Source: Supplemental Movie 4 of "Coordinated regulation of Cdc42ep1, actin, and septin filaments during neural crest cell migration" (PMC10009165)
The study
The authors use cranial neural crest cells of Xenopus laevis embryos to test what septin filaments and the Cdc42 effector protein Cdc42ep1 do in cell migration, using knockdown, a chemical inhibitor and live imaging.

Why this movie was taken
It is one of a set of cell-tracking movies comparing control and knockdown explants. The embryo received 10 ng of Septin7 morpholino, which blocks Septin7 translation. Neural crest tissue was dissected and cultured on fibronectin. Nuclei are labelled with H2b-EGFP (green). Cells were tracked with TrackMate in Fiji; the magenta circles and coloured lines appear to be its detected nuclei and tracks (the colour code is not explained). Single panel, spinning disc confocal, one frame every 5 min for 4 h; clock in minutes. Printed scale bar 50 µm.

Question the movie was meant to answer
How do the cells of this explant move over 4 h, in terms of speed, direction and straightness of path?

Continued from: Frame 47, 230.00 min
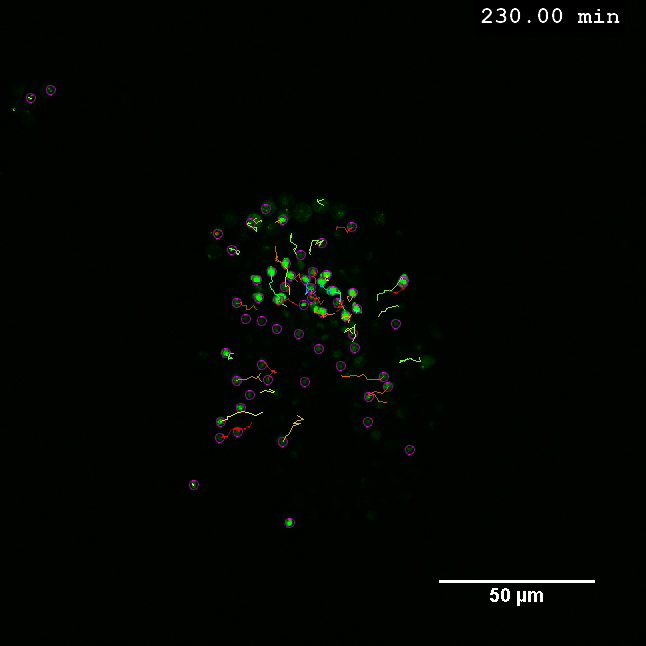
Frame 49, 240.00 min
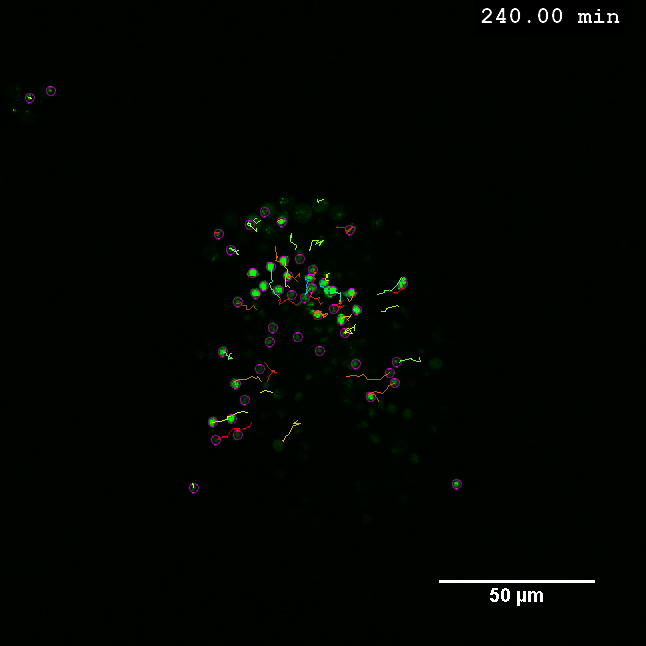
The explant ends its 4 h still spreading on both flanks, with cells advancing unevenly rather than as a front. On the leading flank, the lower bright nucleus moves outward by almost one diameter, and a follower moves farther, closing in behind it. Their neighbours move half a diameter or less. On the trailing flank, two lower nuclei advance about three quarters of a diameter. The diffuse rim disc keeps moving outward without separating chromosomes, so mitosis or damage now looks less likely than an out-of-focus migrating nucleus; its track appears to switch to an inner cell, giving a false reversal.

The doubled nucleus again looks lobed, so its single appearance at 230 min did not settle overlap; a binucleate cell after failed cytokinesis is also possible.

The fast object turns and speeds up while the detached cells stay put, confirming passive drift.

Overall, outward bias and traction persist, but paths are intermittent and often broken by tracking. Whether Septin7 loss slows or bends them requires the control.

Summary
Cranial neural crest cells migrate by gripping fibronectin through integrins, extending actin protrusions and pulling the nucleus along with actomyosin. Contact inhibition of locomotion, known from other Xenopus work (PMC5988567), directs them away from neighbours. Septins support this actin machinery; Septin7 is presumably depleted here.

The explant begins as a compact group (0 min) and spreads from its flanks by 30 min. One flank advances by 110 min while the other pulls back abruptly at 100 min, recovers in part by 125 min and pulls back again at 130 min. Leading cells turn along the rim and stall by 160 min. At 165 min better visibility reveals well-spaced nuclei beyond a dense core. At 175 min the leading flank retracts too: its bright pair is lost and does not return to its place, and by 190 min cells are spreading outward again from farther in. From 190 to 240 min both flanks push outward in alternating spurts, while core cells mostly shuffle. The explant ends about one and a half times as wide and looser, still one population with a crowded centre. H2b-EGFP shows nuclei only, so protrusions, contacts and adhesions are inferred.

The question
The movie answers partly. Flank cells move outward in opposite directions, most clearly at 200 and 240 min, while core cells show little consistent direction. Some outer cells follow fairly straight paths late on, travelling about three to five nuclear diameters in the last hour; core paths bend or double back, and the 160 min turn shows outer paths can too. By the printed bar this is roughly 10 to 17 µm per hour, but the 3 µm nuclei suggest the bar is wrong, so true speed may be several times higher.

In the study's control explant, linked in the same way, cells step only slightly farther per 5 min, but their typical net movement over 30 min is about 1.6 nuclear diameters against 1.0 here, and net distance is 0.74 of path length against 0.50. Control cells also run in parallel as the explant advances to one side. Less persistence, more than lower step speed, is therefore the main difference, but this is one explant each, dimming breaks tracks here, and probable swaps and focus noise also lower straightness, so it cannot by itself be assigned to Septin7 loss. Tracking is broken: about a dozen nuclei at 110 min, over 50 at 165 min.

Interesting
1. Flanks pull back within 5 min (100, 130 and 175 min) and creep out again over tens of minutes, sometimes while the rest of the explant shifts the other way. Periodic adhesion failure and release of tension would explain this; a tilt or height change of the explant could add to it. I am moderately sure of the pattern, not its cause. Membrane and actin reporters, z-stacks and traction force imaging in control and rescued explants would test it.

2. A disc on the rim holds several bright chromatin clumps (165 min), and an outer nucleus looks doubled from 200 min. Failed cytokinesis, known after Septin7 loss in mouse fibroblasts (PMC4133155, PMC4730212), could explain either; dying chromatin or overlapping cells are equally possible. Confidence is low. A membrane marker with z-stacks, plus a caspase reporter, would separate these.

3. The detached group hardly moves in 4 h, and the rim bearing the discs spreads less than the rest. Most discs in the group hold one compact spot, so they are probably rounded, unspread cells, visible at the rim from 10 min. They may be damaged or poorly attached, or may need neighbours to migrate. I am fairly sure they stay put, unsure why. Viability dye, adhesion staining and replating single cells and small groups from control and knockdown explants would test this.

